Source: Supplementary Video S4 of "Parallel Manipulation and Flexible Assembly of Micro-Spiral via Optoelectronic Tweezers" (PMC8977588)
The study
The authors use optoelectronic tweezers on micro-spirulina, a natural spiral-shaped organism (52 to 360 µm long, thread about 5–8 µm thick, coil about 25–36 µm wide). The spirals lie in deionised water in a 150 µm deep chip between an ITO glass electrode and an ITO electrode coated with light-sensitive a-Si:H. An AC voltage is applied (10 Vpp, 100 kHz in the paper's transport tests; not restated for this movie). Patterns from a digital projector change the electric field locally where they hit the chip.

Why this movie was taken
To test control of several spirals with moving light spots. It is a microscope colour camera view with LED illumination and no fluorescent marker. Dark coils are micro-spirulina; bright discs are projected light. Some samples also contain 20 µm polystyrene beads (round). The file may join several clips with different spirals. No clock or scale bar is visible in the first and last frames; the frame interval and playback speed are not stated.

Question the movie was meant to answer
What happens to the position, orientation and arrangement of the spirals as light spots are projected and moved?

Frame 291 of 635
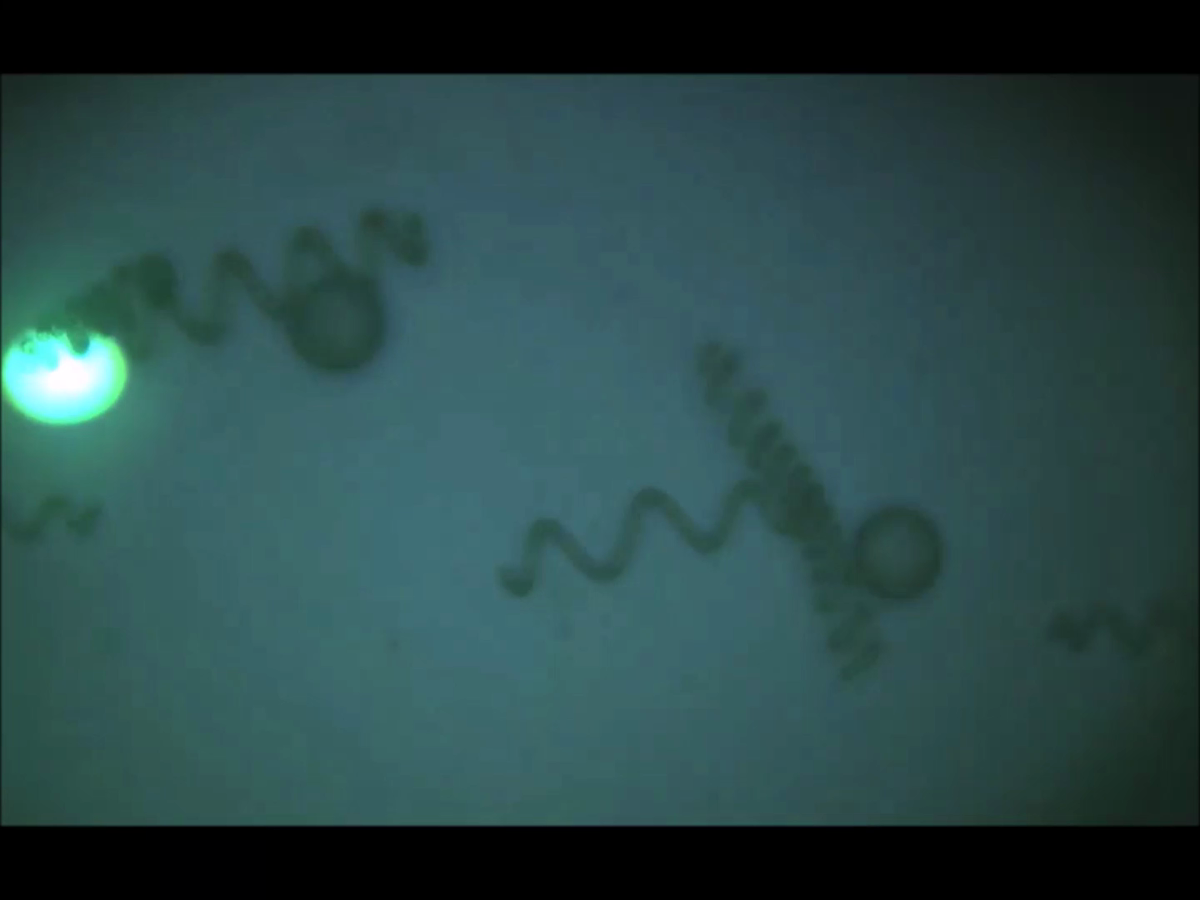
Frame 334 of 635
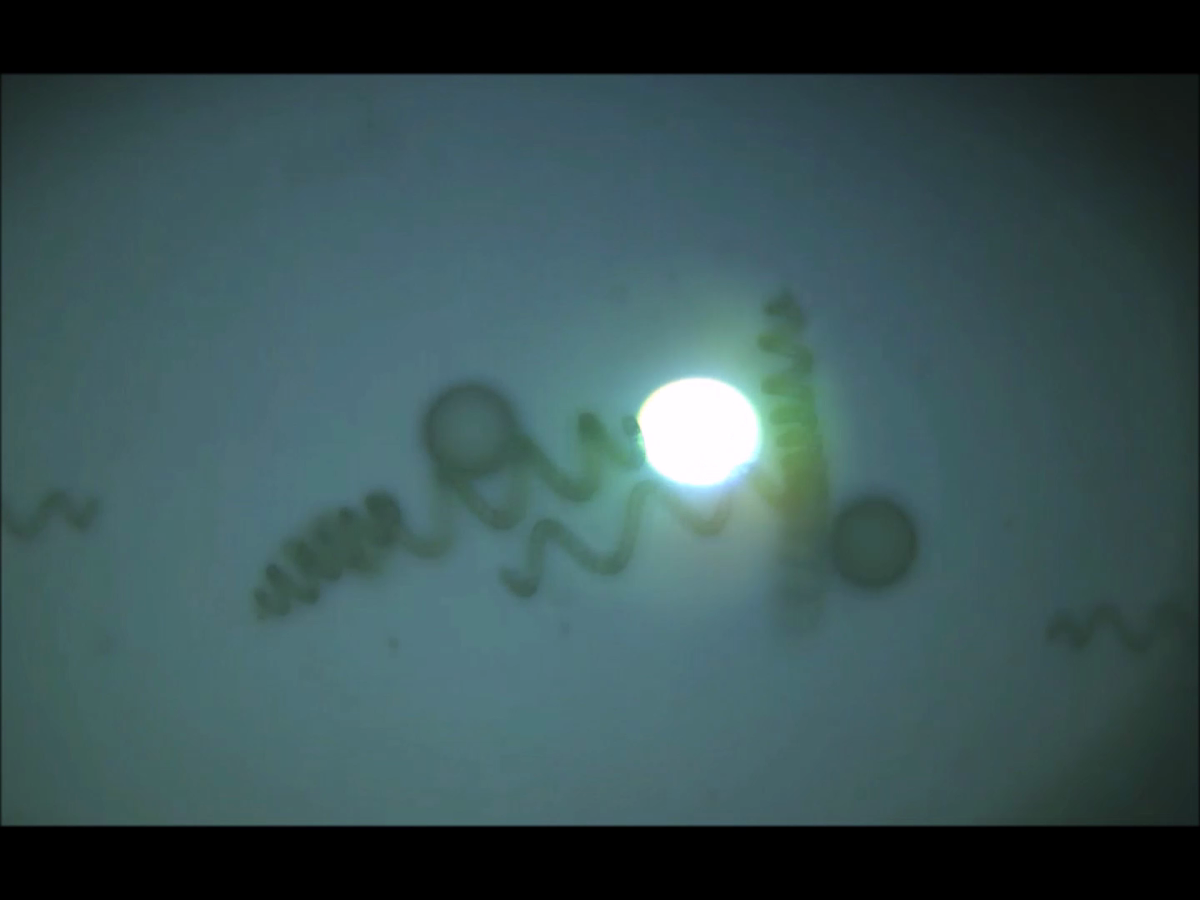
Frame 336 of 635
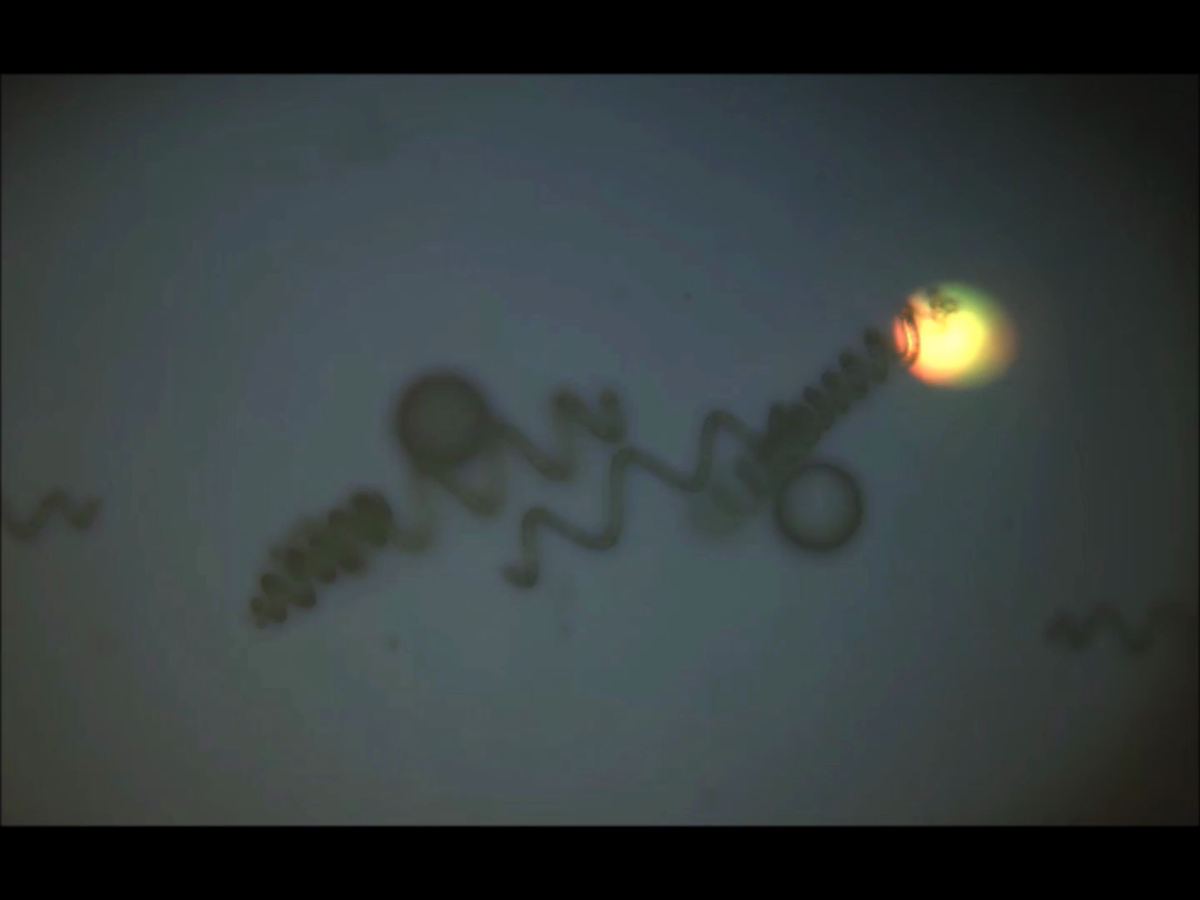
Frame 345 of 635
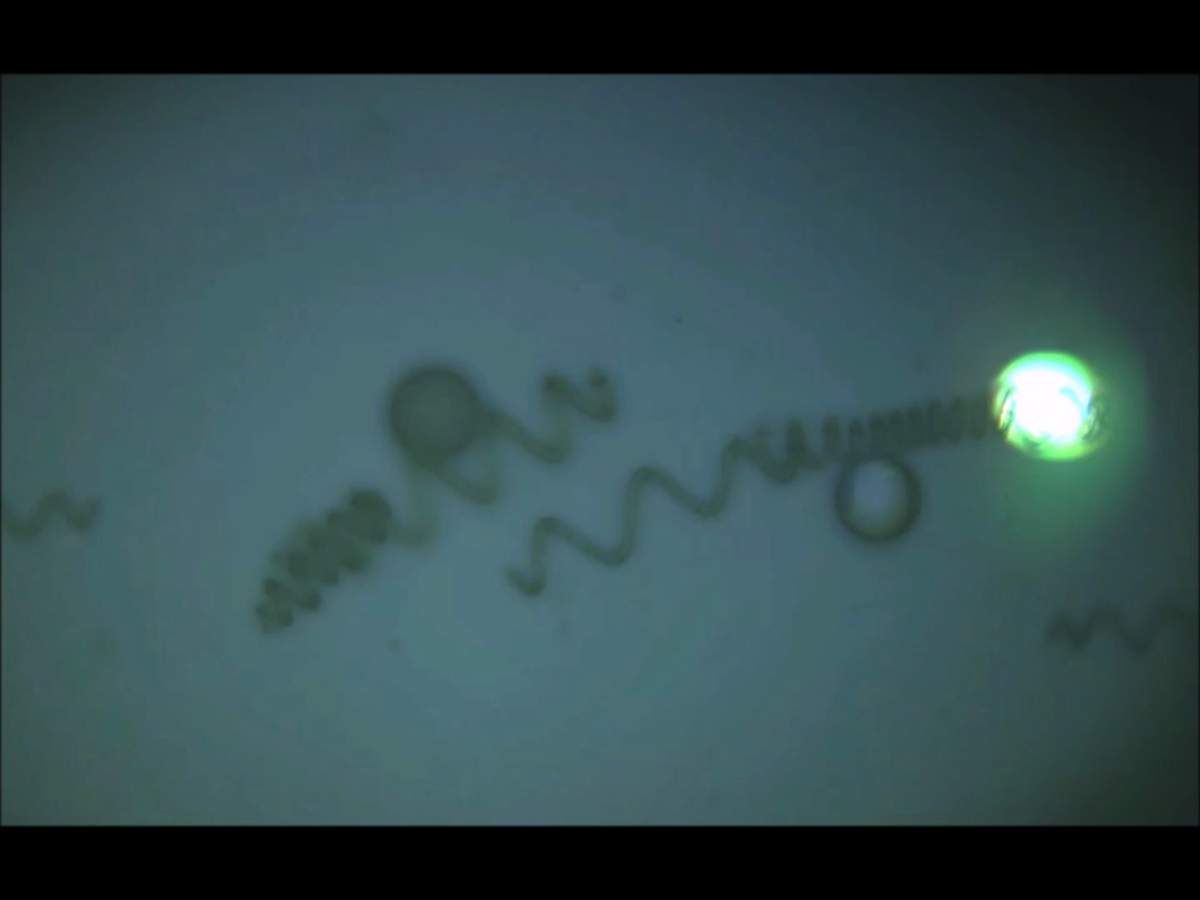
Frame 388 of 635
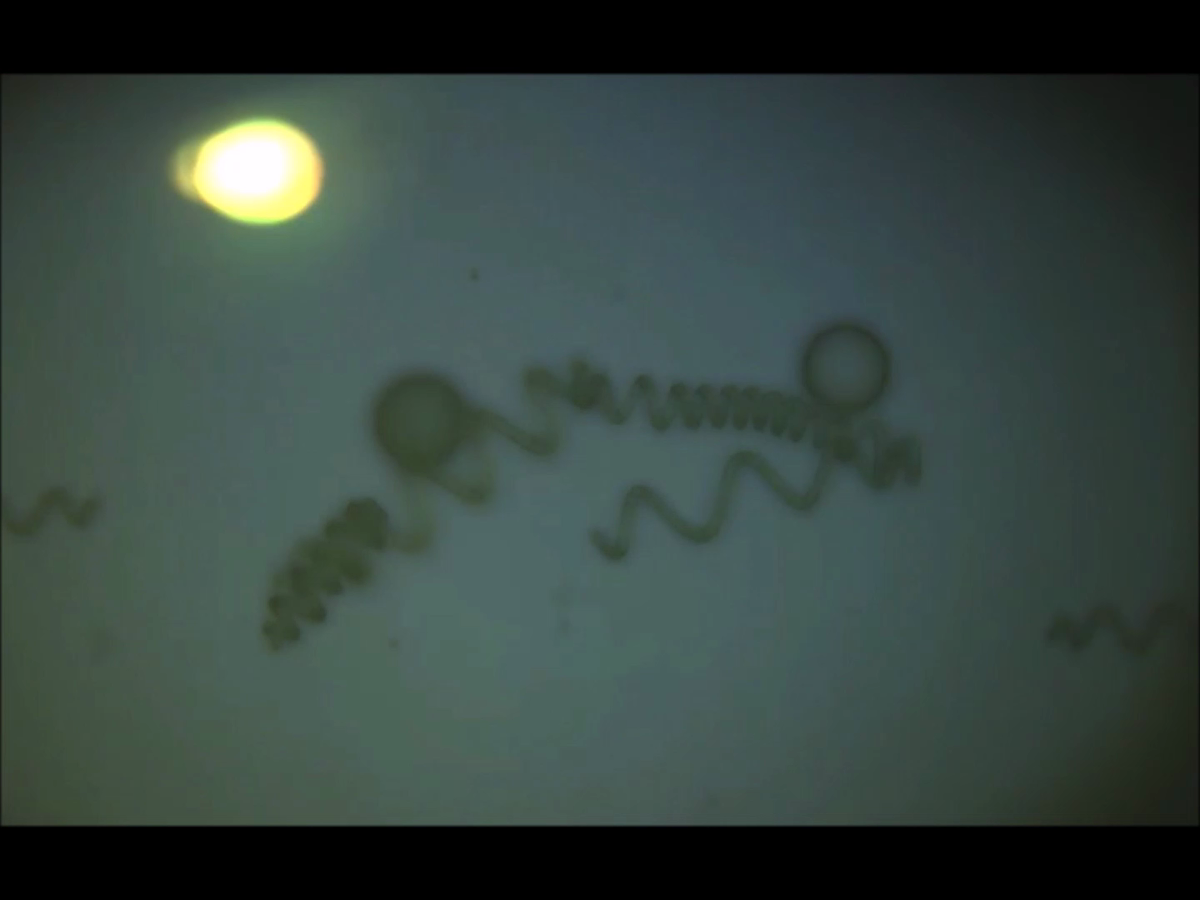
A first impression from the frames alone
The hinge may be two helices meshed turn into turn, able to carry tension yet fold and open freely. Seen: at 291-334 the tight helix continues past the point where the open coil crosses it. At 340-359 the two look like one line with a crowded zone between them, and the whole assembly is towed without separating. After folding, a short coiled stub projects beyond the open coil's exit (clear at 428 and 438). Inference: overlapping turns of two trichomes could interlock like springs, bearing axial load while acting as a soft hinge. A single trichome with a kink or weakened cells remains possible. A purely geometric, adhesive-free joint between helical filaments would be a useful assembly principle and perhaps relevant to how coiled trichomes tangle in mats.

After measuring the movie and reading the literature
Two algal coils form a pullable, foldable joint
In one joint, two separate spiral filaments overlapping by about a turn or two stayed together while one towed the other and the joint folded and reopened, but the movie cannot show whether their turns interlock or simply stick.

The question was whether the hinge between a tight and an open spirulina coil is two helices meshed turn into turn. What cannot be tested comes first: there is no depth, no known field-off period, no unscrewing and no straight filament, so meshing is neither shown nor excluded. Everything below rests on one joint.

There are two organisms. Fig 8B opens with the bead-bearing tight helix and the open coil lying apart. The movie begins with them in contact, the open coil crossing the helix mid-length. A single kinked trichome is very unlikely.

The contact was not fixed at first. Between 335 and 341, as the helix swung round, the crossing went from the pulled-end side of the bead to the tail loops, about 100-150 px along the helix. Against a simple slide, the distance from bead to free end changed by only 10 px net, and the helix was tilted, so projection contributes. A mesh locked from the start is not what is seen.

Once in the tail, the joint held. From 353 to 359 the overlap moved 95 px and the open coil's free end 93 px, with background motion of 1 px or less. The bead moved about 140 px; the helix between joint and bead seems to have stretched (hand-read). The limbs then folded to about 27 degrees and reopened to about 109, with two or three tail loops beyond the crossing.

Interlocking is not required by this. Of five other contacts inspected by eye, four flexed and held and one came apart. None was measured for load. The paper's forces are 1-4 pN, which weak adhesion could bear (inference), and beads adhere to these filaments.

One fact favours hooking. Tail loops are spaced mostly 31-40 px, middle turns about 18-25 px, and the thread is about 12 px, so a second thread fits easily only where the joint finally held. That is suggestive, from one event.

The paper reports a 'link lever' and 'Z-shaped linkage' but not what holds it. The nearest paper opened, PMC12954744, already attributes bulk spirulina cohesion to interlocking; PMC7242426 treats tangling of helix pairs geometrically. What remains is a direct view of a single pair towed and folded; my limited searches found no such test.

Verdict: observation confirmed; two-filament part supported; 'meshed, adhesive-free' not shown.

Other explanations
1. Turn-into-turn mesh or hook (about 35%). FOR: spacing minus thread leaves about 20-28 px in the tail but only about 6-13 px mid-helix, so a second thread fits easily only where the joint finally held; registration held under one tow. AGAINST: no depth information; no unscrewing seen; other contacts with less visible overlap also hold and flex; a thread lying across the loops would look the same.
2. One trichome with a kink or weak cells (under 3%). Contradicted by separate pieces in Fig 8B panel 1 and by the shifting contact. Residual risk: identity between figure and movie is by shape and bead position only.
3. Field-induced attraction alone (about 7%; may contribute to the best explanation). No field-off interval is identified, so untested. The one contact that released shows touching is not always binding.
4. Imaging artefact or drift: rejected, background 1 px or less. Playback may be sped up or cut, so no speeds are given.

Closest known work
Nearest opened: PMC12954744 (passages). Same organism and idea: spirulina trichomes can physically entangle, and cohesion of printed biomaterial is attributed to interlocking. Differs: bulk material, inferred from rheology and compression. What is left as new: direct view of one pair being towed and folded through one joint.
PMC8977588 (opened, source): same assemblies and linkages; joint mechanism not discussed.
PMC7242426 (opened, passages): geometric conditions for two rigid helices to tangle (flagella); theory, different filaments.
PMC5945045 (opened, keyword search gave no match for entangle, interlock, aggregate or clump): bending stiffness of straight and helical Arthrospira per its abstract.
PMC12986396 (not opened, abstract): simulated tension of entwined coiled carbon nanotubes.
PMC4017220 (not opened, abstract): Spirulina-templated microcoils.
Li 2016 RSC Advances, cited by the source for microcoil assembly in electric fields: not read.

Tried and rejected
Single kinked trichome: rejected on Fig 8B panel 1 and the shifting contact. Stage drift: rejected. Bead-to-free-end distance as a measure of joint slip: rejected; its net change at 335-341 is only 10 px although the contact appears to change side of the bead, and after 341 its increase lies mostly between joint and bead. Automatic loop-spacing profiles gave usable peaks only on some scan lines and frames. Hough bead radii are off at 349, 357 and 369, so bead positions there are approximate. My earlier note that the 337 bead fit looked wrong was mistaken: it agrees with the picture. Left helix touching and leaving the open coil, suggested by Fig 8B panel 2, is not seen in the movie, so it is not used as a detachment control.

